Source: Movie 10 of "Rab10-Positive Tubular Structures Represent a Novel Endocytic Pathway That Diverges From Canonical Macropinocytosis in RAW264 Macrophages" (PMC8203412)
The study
The authors film RAW264 mouse macrophages to follow the small GTPase Rab10 during macropinocytosis, the uptake of fluid through cup-like folds of the cell surface. They often use photoactivatable Rac1 (PA-Rac1), switched on by blue light and off when the light is removed, to induce surface ruffling and cups (unclosed cups are called premacropinosomes).

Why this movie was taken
It is one of a series comparing Rab10 with markers of known endocytic compartments. One live cell is shown in three panels: left, Rab7 (green), a late endosome marker; middle, mCherry-Rab10 (red); right, merge (overlap yellow). The frame label says EGFP-Rab7, while the caption and methods say mCitrine-Rab7. Repeated PA-Rac1 ON-OFF cycling was the main condition for this part of the study, but the caption does not state it for this movie. Playback is ×80; no clock is printed and the frame interval is not given. Scale bar 10 µm.

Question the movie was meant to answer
How do Rab10-labelled and Rab7-labelled structures relate to each other in space and over time?

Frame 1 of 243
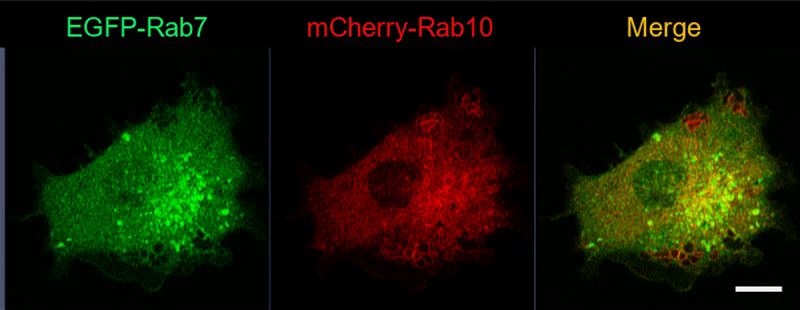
This macrophage drinks fluid by raising Rac1- and actin-driven ruffles that fold into cups. In conventional macropinocytosis the cup seals, and the vacuole matures from Rab5 to Rab7 before meeting lysosomes. Rab GTPases mark such steps because, when GTP-bound, they insert in a particular membrane and recruit effectors; the rest stays soluble in the cytosol. Rab7 here reports late endosomes. Rab10 is known from other work in recycling, exocytic and tubular endosomal traffic, so the movie asks whether Rab10-coated cups and vacuoles go on to acquire Rab7 or follow a separate route.

The cell is already active at its surface. Rab10 outlines a cluster of round, dark-lumened, fluid-filled compartments along one margin and patches of folded membrane at the opposite edge, and a thin Rab10 line running inward from one patch may be a tubule. One optical plane cannot show whether these compartments are sealed or still open cups. Rab7 is not enriched on them; it sits mainly on compact endosomes crowded beside the nucleus, with a few near the periphery. The mixed signal in that crowded region probably reflects dense cytoplasm and overlapping pools, and does not establish shared membranes. So the two Rabs begin largely on different compartments. Whether PA-Rac1 is on cannot be told.

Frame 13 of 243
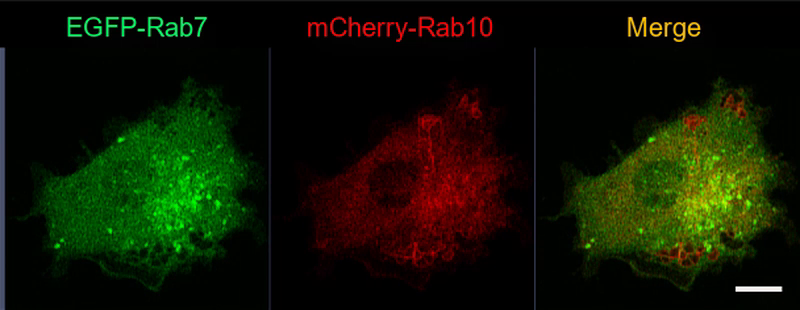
The cell now shows its Rab10 membranes as a connected system. The line I called a possible tubule sharpens and stays continuous, running several micrometres from the Rab10-rich patch at the edge to beside the nucleus, so a tubule is now the better reading. Folded membrane around that patch also becomes outlined, with side walls reaching inward, as a cup or ruffle seen in section would look. In the worm intestine, RAB-10 and its effector EHBP-1 bridge tubular recycling endosomes to actin filaments, and those tubules need both actin and microtubules to stay intact (PMC4894640); in a companion movie of this study, Rab10 tubules extend along labelled microtubules. Something similar may happen here, carrying membrane away from, or into, the cup. Growth is not proven: Rab10 loading or a shift into focus could also make the tubule clearer.

The opposite cluster keeps its Rab10-lined compartments, though their outlines rearrange. Rab7 rims neither these, the patch nor the tubule, while Rab7 endosomes jostle near the nucleus. So Rab10 membranes have persisted and remodelled without visible Rab7 acquisition, but the interval may be too short to exclude later maturation.

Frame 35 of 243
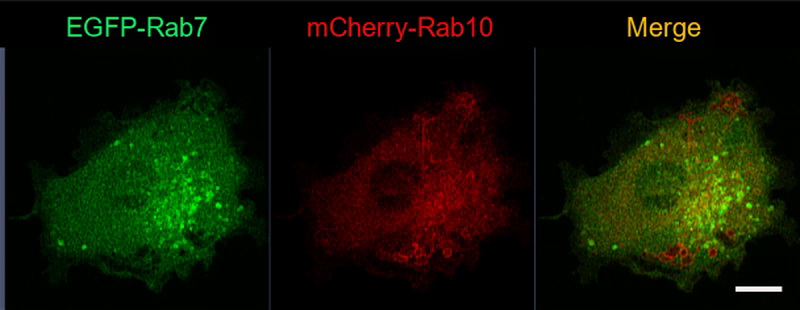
The cell dismantles one Rab10 domain while keeping others, so Rab10 on these membranes is locally controlled. The patch at the head of the tubule thins progressively to a faint cap, whereas the margin cluster on the opposite side stays well labelled, so bleaching alone is an unlikely cause. Rab10 may be released after GTP hydrolysis, the folds may flatten back into the surface, or membrane may drain down the tubule. The tubule outlasts the patch, flickering and then reappearing as a straighter line, which would suit a tube held under tension along a microtubule. The neighbouring edge patch also extends thin lines inward, so tubulation is probably not unique to one cup.

In the margin cluster, vacuoles contract as their Rab10 rims brighten. One isolated vacuole stays round while its lumen tightens inside a stronger rim, and several of its neighbours become smaller or irregular. A small lumen farther along, beside a slit-like dark space that has been there since the start, also gains a distinct Rab10 rim. Rab10 may be concentrating as membrane area shrinks, or still be arriving. Rab7 endosomes keep shuffling close by, yet no Rab7 rim forms on any of these rings, arguing against a Rab10-to-Rab7 switch here.

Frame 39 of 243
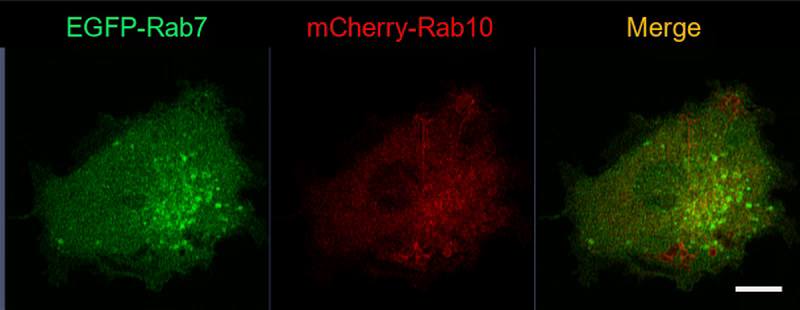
The cell now has Rab10 tubules at two surface sites, which strengthens the idea that tubulation is a shared property of these Rab10-rich folds. The first tubule stays straight and can be followed further toward the perinuclear region, while a curved one becomes clear beneath the neighbouring patch, whose outlined folds become less distinct. Membrane may be drawn from the patch into the tubule, probably along a microtubule, but a shift in focus could also expose a tubule that already existed.

Both Rabs dim across the whole cell, so a focus or illumination change is likely. The fainter vacuole rings in the margin cluster, including the small ring that is almost lost, therefore do not show Rab10 release. The isolated vacuole keeps its Rab10 rim without a distinct Rab7 coat. Rab7 stays on perinuclear endosomes and outlines neither tubule, so these carriers do not look like late-endosomal tubules.

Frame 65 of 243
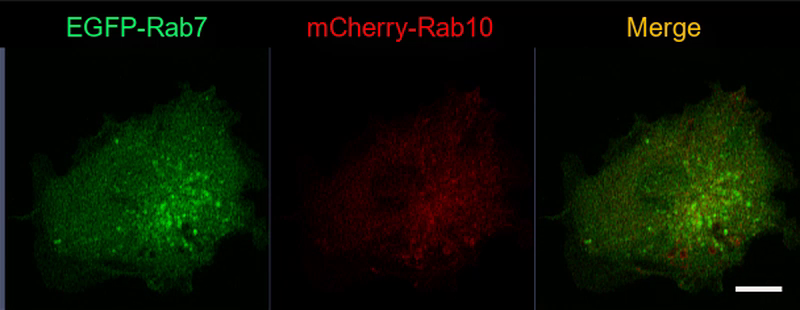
The cell now dismantles its first Rab10 tubule and much of its vacuole cluster, while keeping the second tubule. The first tubule fades along its outer part, under a cap reduced to a faint remnant, while its inner part beside the nucleus still stands out from the cytosol. The curved tubule beneath the neighbouring patch persists with undiminished contrast even as its folds weaken. Overall Rab10 signal drops, so bleaching or focus contributes, but this unequal loss along and between tubules suggests local Rab10 release, breakage or retraction inward.

The margin vacuoles also shrink: a cluster of several open rings contracts to a few small rings and bright patches, and the small ring beside the dark space disappears. Their lumens probably collapse by losing fluid and membrane, through tubules or back to the surface. The isolated vacuole keeps its Rab10 rim. None shows a Rab7 coat as it goes, so these Rab10 compartments vanish without visible maturation.

The slit-like dark space that excludes Rab7, present from the start near the margin, narrows and shifts inward, and Rab10-rich membrane gathers at its margin-facing end. Its early position close to the edge suits an infolding under a ruffle, but a connection to the outside is not resolved.

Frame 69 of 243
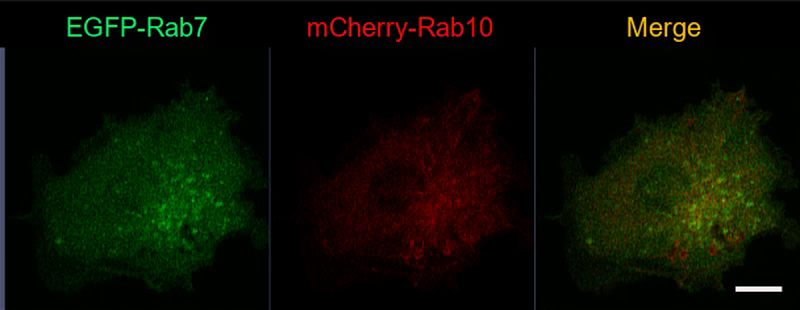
The cell keeps its second Rab10 tubule and shows Rab10-lined folds again around it. At the neighbouring patch, Rab10 traces an elongated loop, as the walls of a cup or ruffle would look in section, and the line inward from it stays in the position held by the curved tubule. The loop may be returning to the focal plane, or Rab10 may be recruited again to folds that had persisted.

In the margin cluster, two Rab10-ringed vacuoles regain clear rims around dark lumens, so they had not shed their Rab10, while a third beside them becomes less distinct. Rab7 forms no coat on the clear rings. Its endosomes blur and dim across the whole cell just as Rab10 sharpens, which points to a focus or illumination shift rather than Rab7 leaving membranes. The dark space inward of the vacuoles persists, with Rab10-rich membrane still gathered at its margin-facing end.

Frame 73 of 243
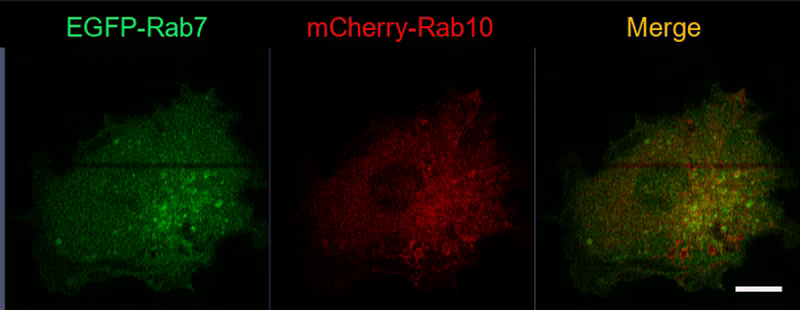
The cell keeps its Rab10-lined compartments and surface folds essentially as they were, so this interval shows persistence, not a new step in trafficking. Rab10 brightens almost everywhere at once, in the cytosol around the nucleus as well as on membranes. New protein or coordinated recruitment would be unlikely to do this so quickly, and a shift in focus or illumination is the better explanation. The gap in Rab7 across the cell is a scanning interruption, not loss of Rab7 from membranes.

The two vacuoles in the margin cluster retain Rab10 rims around dark lumens, and the elongated fold at the opposite edge keeps its walls, with a thin line still leading inward. Rab7 endosomes sharpen again beside the nucleus, some as small rings of their own, yet the Rab10 vacuoles gain no clear Rab7 coat. The two Rabs therefore still mark largely separate membranes.

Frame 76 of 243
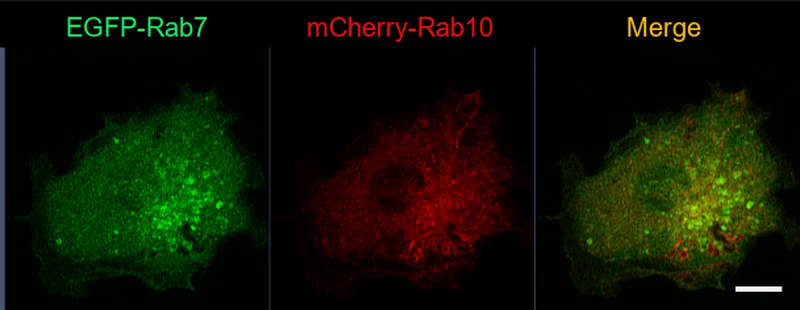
The cell again shows a Rab10-lined fold continuous with a tubule. At the edge opposite the vacuole cluster, the loop's walls sharpen and a thin, slightly beaded line runs from its base toward the nucleus. Rab10 may be loading onto this membrane as the tubule is drawn inward, but a faint line was already there, so a return to focus could also reveal it. Either way, cup-like folds and tubules remain associated, without a Rab7 coat.

The dark space beside the vacuoles becomes larger and more elongated, excluding both Rabs from its interior. The Rab10-rich membrane at its margin-facing end now extends as a line along one side, so it looks more like a Rab10-bearing infolding or fluid compartment. Rab7 endosomes lie against it without forming a continuous rim. Faint Rab10 outlines also appear in the thin cell margin beyond the vacuole cluster, a possible new fold.

Rab7 brightens in cytosol and endosomes together, which suggests recovered illumination or focus rather than recruitment. Even with this stronger signal, the Rab10-ringed vacuoles show no clear Rab7 coat.

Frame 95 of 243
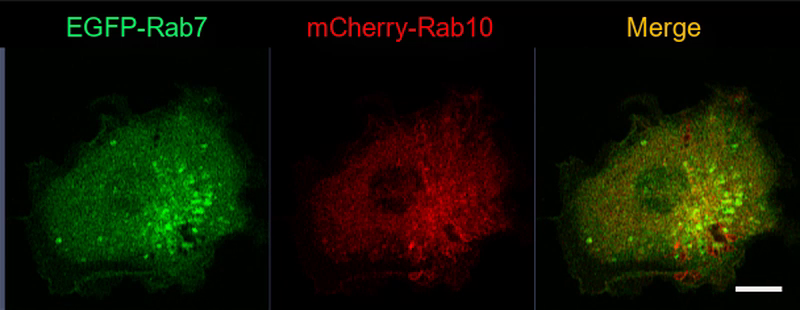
The cell dismantles the Rab10 loop and its tubule at the edge opposite the vacuoles. The line first loses contrast, then breaks down to a short curved piece and a spot near its inner end, and finally cannot be followed. Cytosolic Rab10 is brighter by the end, so bleaching is an unlikely cause. The tubule probably breaks, retracts or sheds Rab10, although leaving the focal plane remains possible. Rab7 does not appear along it as it goes. Some micrometres along the same margin, where the first patch and tubule had been, small dark lumens that exclude Rab7 become a Rab10-rimmed vacuole.

The vacuole cluster remodels too. Its two round Rab10 rings narrow into irregular, folded outlines, as if losing fluid or membrane. A separate Rab10-bordered fold becomes clear in the thin margin beyond them while both rings are still in place, so it is not one of those vacuoles displaced outward but new, or newly in focus. The dark space persists, partly edged by Rab10.

Rab7 endosomes rearrange beside the nucleus, many now looking elongated, perhaps because they are moving. None forms a coat on the shrinking Rab10 compartments, so this remodelling again occurs without visible Rab7 acquisition.

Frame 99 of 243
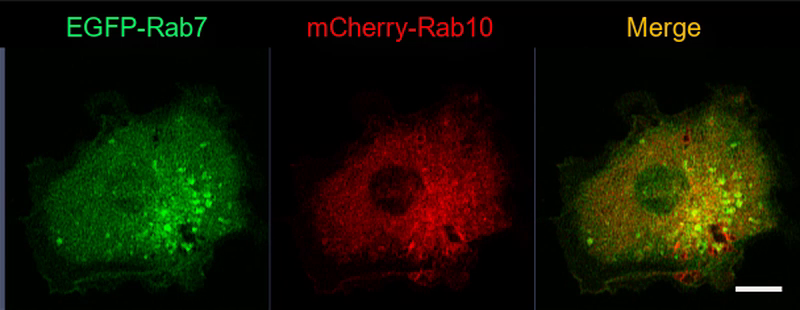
The cell mostly holds its existing Rab10 compartments over this short interval. Rab10 rises throughout the cytosol while the nucleus becomes more sharply outlined, so a shift in focus or illumination explains this better than membranes releasing Rab10. The lost tubule does not return, which fits its breakdown, although brighter cytosol could hide a thin line.

The small Rab10 vacuole at the site of the first patch becomes more distinct. It lies a few micrometres inside the margin, on the course the first tubule had taken; its rim is clearer around a dark lumen, and Rab7 is excluded there without forming a coat. It may be membrane left from that cup or a new infolding at the same spot, but one plane does not show its origin.

Beside the large dark space, a curved Rab10 fold flattens into a straighter border along it, as if the fold were collapsing or merging, while the fold nearest the margin becomes less cleanly ringed. Rab7 endosomes shift only slightly and coat none of these membranes.

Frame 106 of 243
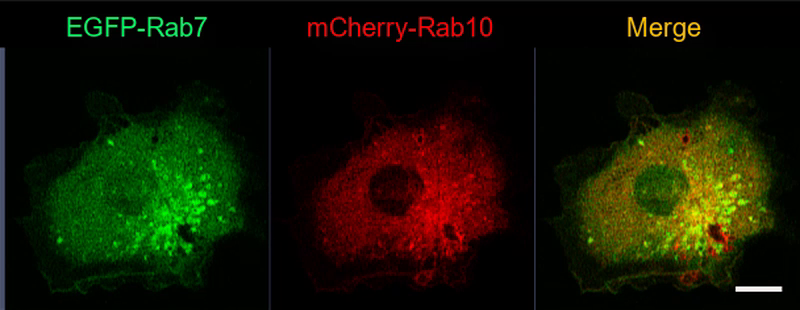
The cell keeps a Rab10 vacuole and rounds it up while its late endosomes move separately. On the former course of the first tubule, the small vacuole goes from a narrow, uneven outline to a rounder dark lumen with a clear Rab10 rim. Its membrane is probably relaxing into a sphere as tubules or folds are lost, although a slight change in focal plane could look similar. The lumen excludes Rab7 and gains no Rab7 coat.

Beside the large dark space, the Rab10 border I described as flattening is again a curved, folded outline, so it had not permanently collapsed or merged. Rab10 reaches into the area that excludes Rab7, which supports a Rab10-bearing infolding or compartment there.

Rab7 endosomes jostle and crowd more densely beside the nucleus, but cytosolic Rab7 also brightens, so focus or illumination contributes and new recruitment is not shown. More overlap in this crowded region does not establish shared membranes.

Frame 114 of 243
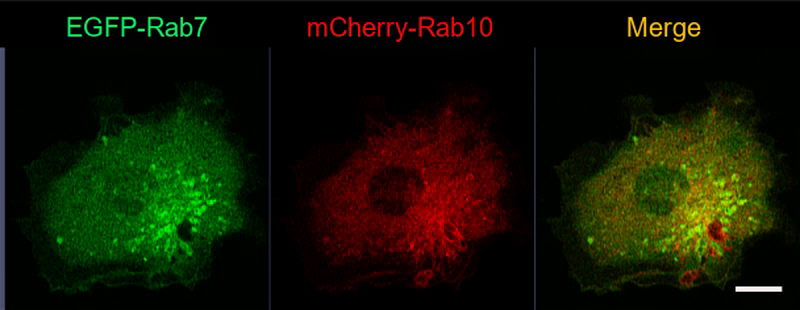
The cell loses the small Rab10 vacuole where the first tubule had been. Its lumen first shrinks to a small pit inside a Rab10 ring, then neither ring nor lumen can be found. The matching hole in cytosolic Rab7 disappears too, so this is more than Rab10 leaving the membrane. The vacuole probably collapsed, by draining through tubules or an opening to the surface, or it left the focal plane. The rounding I noted earlier therefore did not lead to a lasting vacuole here, and no Rab7 coat appeared before its loss.

Beside the other margin, Rab10 now forms fine lines along and across the dark space and fanning out around it, where Rab7 is still excluded. This membrane is probably folding or tubulating, although dimmer cytosolic Rab10 and a focus shift could expose existing lines. The ring nearest the margin also regains a clear lumen. Rab7 endosomes crowd nearby but do not outline these structures.

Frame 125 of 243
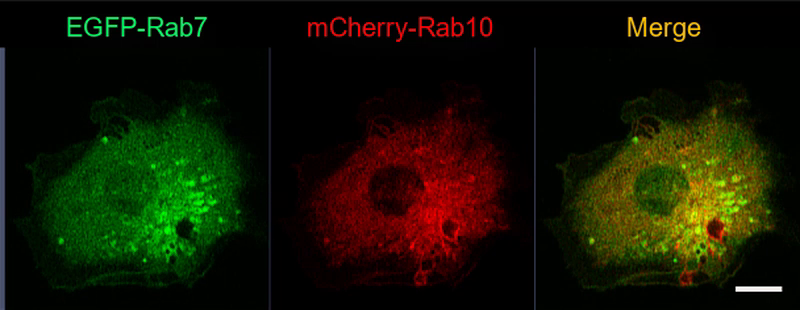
The cell resolves the folded Rab10 membrane at the large dark space into a rounder vacuole. The lines crossing it clear, and its lumen widens to almost 5 µm across inside a distinct Rab10 rim, strongest on the side facing the cell margin. This favours a Rab10-bearing compartment over loose folds, although one plane cannot show whether it has sealed. Its membrane is probably rounding as folds or tubules merge into it or retract; the surrounding fan of lines becomes shorter and less distinct, though brighter cytosolic Rab10 hides some of it.

Between this vacuole and the margin, small dark lumens become clear, and at least one carries a Rab7 ring of its own with no Rab10 rim, while another nearby shows neither coat distinctly. Late-endosomal and Rab10 compartments thus lie within a few micrometres of each other without sharing a coat. The ring nearest the margin narrows, with a thin Rab10 line leading inward from it. At the opposite edge, at a new site along the margin from the first patch, folds open into clearer loops, consistent with renewed ruffling.

Rab7 endosomes press against the rounded vacuole but form no continuous coat, so rounding up is not accompanied by visible Rab7 acquisition.

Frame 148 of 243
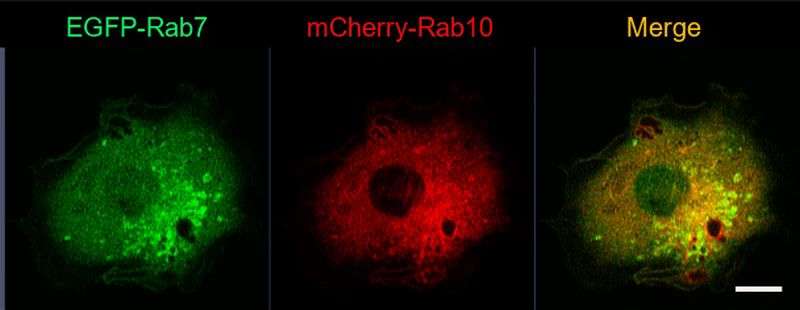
The cell holds the rounded Rab10 vacuole, with its membrane still enriched in Rab10 over Rab7. The lumen stays open at a similar size. Its margin-facing rim thins and a small side lumen opens beside it there, so folds attached to the vacuole may be separating or draining. The rest of the rim mainly loses contrast against rising cytosolic Rab10, so release of the coat is not shown. Rab7 endosomes remain crowded alongside without forming a continuous coat, so there is no visible exchange of Rab10 for Rab7.

Nearer the margin, a larger lumen opens beside the small ring and becomes enclosed by thin Rab10 walls that continue inward as lines, while the ring itself is squeezed to a narrow side lobe; both then lose definition by the end. Such opening and blurring of neighbouring folds suits unsealed cups in a ruffle better than sealed vacuoles, though focus could contribute. At the opposite edge, folds also open around a larger dark space bordered by Rab10, suggesting continued ruffling.

Small Rab7-ringed lumens between the vacuole and the margin stay in place, without a matching distinct Rab10 rim.

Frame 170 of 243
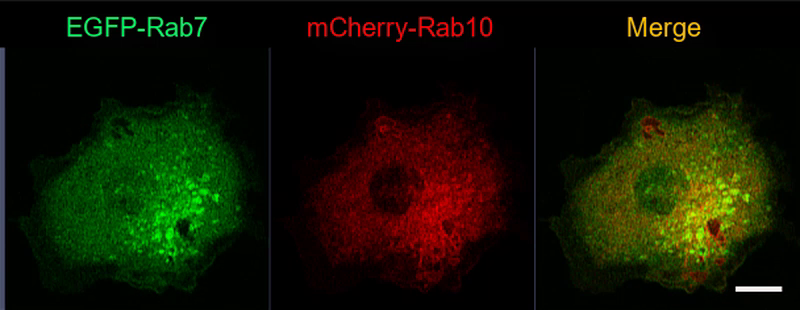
The cell keeps its large Rab10 vacuole for most of this interval, with an open lumen of similar size, and then both Rab10 signal and view change quickly at the end. The lumen narrows and fills with faint Rab10 while Rab7 stays excluded. The vacuole may be shrinking, but the nucleus blurs and the thin cell margin appears all round at the same time, so the plane has probably dropped toward the substrate and cuts the vacuole's Rab10-bearing floor. The wider outline is therefore not proof of spreading.

Before that shift, the Rab10 loop nearest the margin gradually loses definition, consistent with an unsealed ruffle flattening. Fine Rab10 lines then reappear between the vacuole and margin, around small lumens, so the fan of folds or tubules had probably persisted out of plane. A small Rab10 ring also comes into view there. At the opposite edge, the folds reduce to a small Rab10-rimmed loop.

Rab7 endosomes stay crowded beside the vacuole without a continuous coat, and Rab10 remains the marker enriched on its membrane, so no Rab7 exchange is visible.

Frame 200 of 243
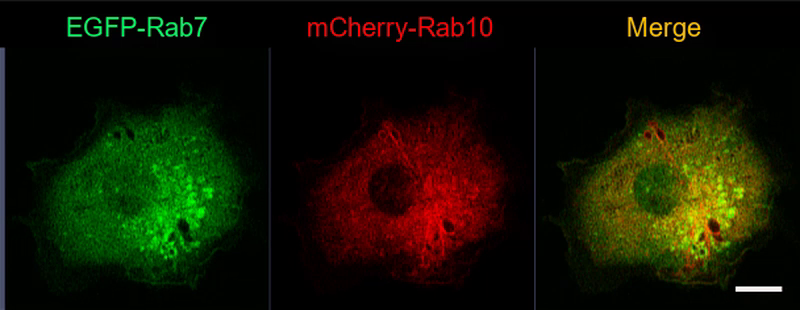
The cell draws out a new Rab10 tubule from its cup-like folds, repeating at a third place on this side what it did earlier at two others. The small loop opposite the vacuole cluster first resolves into two or more Rab10-rimmed lobes. A short line then reaches inward from their base, and within a few time points it becomes a clear, straight tubule reaching beside the nucleus, with one lobe tapering into it. Because the short extension precedes the long line, real elongation, probably along a microtubule, is more likely than in earlier cases, although the sharper nucleus at the end means focus also helps. Both lumens exclude Rab7, and no Rab7 coat follows the lobes or tubule.

The large vacuole persists and its lumen reopens in Rab10, so the narrowing I noted was at least partly optical, although it stays smaller than before. Between it and the margin, the fan condenses into straighter Rab10 lines, and a small Rab10 ring near the edge contracts to a spot and disappears without gaining Rab7. A small Rab7-ringed compartment, in place since earlier, stands out more strongly among them and has no distinct Rab10 rim of its own.

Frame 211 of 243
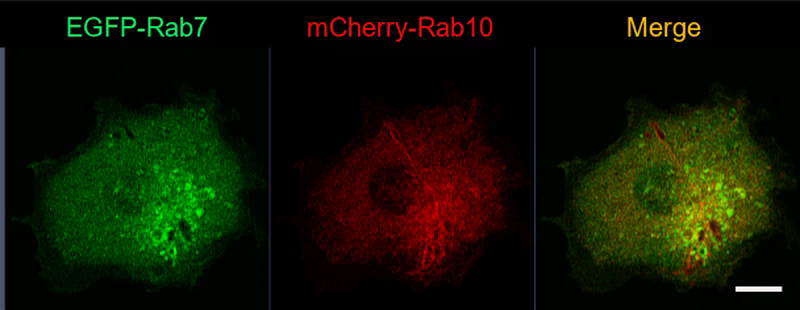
The cell keeps the new tubule and seems to feed its parent cup into it. The attached lobe narrows from an open loop to a tapered slit that runs straight into the tubule, and its dark, Rab7-excluding lumen becomes slimmer too. This suits membrane and fluid draining inward while the tubule is held taut, probably by microtubule motors. The neighbouring lobe loses its Rab10 ring and its lumen shrinks, so the cup may be collapsing as a whole. Neither gains a Rab7 coat.

The large vacuole's lumen shrinks by about a third in section and becomes less distinct in Rab10. Both Rabs dim and the nucleus loses contrast at the end, so focus contributes to the last step, but the lumen was already narrowing before that, which favours real loss of volume. Nearer the margin, a Rab10 loop stands out more clearly from its surroundings, with lines leading inward. The Rab7-ringed compartment close to it keeps its own coat without a distinct Rab10 rim, so the two Rabs mark neighbouring but separate membranes.

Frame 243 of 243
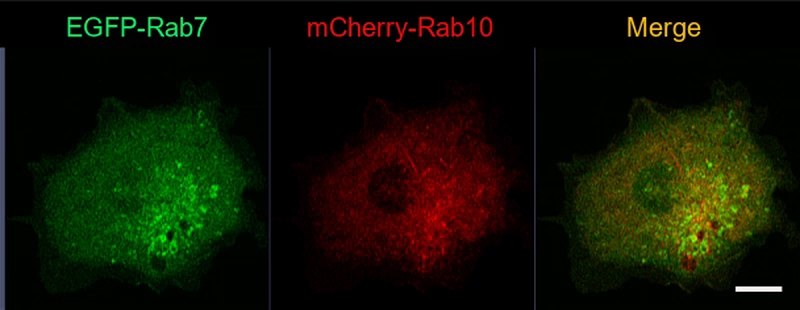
The cell uses up the cup and then loses the outer half of its tubule. The tapered slit closes first, its Rab7-excluding lumen disappearing as only a line remains; the line, some 14 µm long, then shortens from the surface to an inner segment of about 6 µm beside the nucleus. Cytosolic Rab10 dims and only partly recovers, but the inner segment keeps its contrast while the outer part vanishes, so dimming alone does not explain the loss. Membrane probably drained into the tubule, which then detached and retracted inward, or shed Rab10 from its outer end; tilting out of the plane is also possible. This looks like a cup lost through tubulation rather than sealed into a vacuole, with no Rab7 appearing along it.

At the opposite margin, the large vacuole's lumen shrinks by more than half, to a small remnant, still without a Rab7 coat. A rounded area excluding Rab7 but containing Rab10 persists near the edge, probably folded membrane. The small lumens with Rab7 rings nearby have kept those rings in place for a long time without a Rab10 rim, so they are not recent conversions of the Rab10 vacuoles followed here, though an earlier origin cannot be excluded. Across the movie, Rab10 cups and tubules that can be followed come and go without a Rab7 stage.

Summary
This macrophage folds its surface into fluid-holding cups, a step driven by Rac1 and actin in macropinocytosis. Rab10 marks these folds, nearby vacuoles and tubules running from them toward the nucleus, while Rab7 marks separate late endosomes crowded beside the nucleus. No clock is shown, so times are frame numbers. The 243 frames hold 65 distinct images; if the file plays at 30 frames per second, ×80 would make these about 10 s apart and the movie about 11 min.

Tubules formed at three sites along one side of the cell. The first was evident by 13, clearest at 35–50, and reduced to its inner part by 65; a small Rab10 vacuole then occupied its course and vanished by 114. The second, from a neighbouring patch, was clear by 39, brightest at 76 and lost by 95. At the third, a cup extended a tubule by 200, narrowed into it by 211, and left only the inner half of it by 243. At the opposite margin, a cluster of Rab10 vacuoles contracted to a few small rings by 65. A slit-like space present from the start there became a large round Rab10 vacuole by 125, almost 5 µm across, which shrank to a remnant by 243. Focus and brightness shifts make some apparent losses uncertain. PA-Rac1 cycling cannot be read from the movie.

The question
The movie answers this partly. In space, Rab10 and Rab7 mark largely separate, often neighbouring membranes: Rab10 rims and tubules lack Rab7 coats at frames 1, 39 and 148. In time, Rab10 structures that could be followed formed, tubulated or shrank without visible Rab7 acquisition (13–65, 76–95, 106–114, 200–243), which argues against a conventional Rab10-to-Rab7 sequence for them. Small lumens with Rab7 rings do lie among the Rab10 membranes at the vacuole margin, but at least one can be followed in place from about 103 to the end with no Rab10 rim, so it is not a late conversion seen in this movie. In RAW264 cells, conventional macropinosomes acquire Rab5, then Rab21, then Rab7 (PMC2726762), so Rab7 is known to be detectable on such vacuoles. Overlap in the crowded perinuclear region is unresolved in one plane, and one cell cannot establish a general rule.

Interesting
First, the last cup narrowed into its tubule, which then shortened from its outer end (200–243). Tubulation may retrieve unsealed cup membrane without making a macropinosome. I am moderately confident. Companion movies show Rab10 tubules extending along microtubules, and Rab10 cups piling up without long straight tubules in nocodazole. Volumetric imaging with a membrane marker and fluid dextran, with or without EHBP1 depletion, would test drainage and sealing.

Second, the three tubules started from places spread over roughly 18 µm of margin, yet ran toward the same region beside the nucleus, where late endosomes crowd. This suits cups using different microtubules that converge on one organising centre, not one reused track. Confidence is moderate. Labelled microtubules with a centrosome marker, and localised PA-Rac1 activation at chosen sites, would test this.

Third, the large vacuole stayed open for a long time and then shrank to about a sixth of its peak section (125–243), with Rab10 enriched over Rab7 at its rim for most of that time and no continuous Rab7 coat. It may be draining like the smaller Rab10 vacuoles, only more slowly. Confidence is moderate for the shrinkage, low for the route. The rule may have exceptions: in the companion Rab5a movie, one vacuole with a weak Rab10 rim loses Rab10 as it gains Rab5a. Dextran washout with Rab5, Rab7 and Rab10 imaged together would test which vacuoles seal and convert.

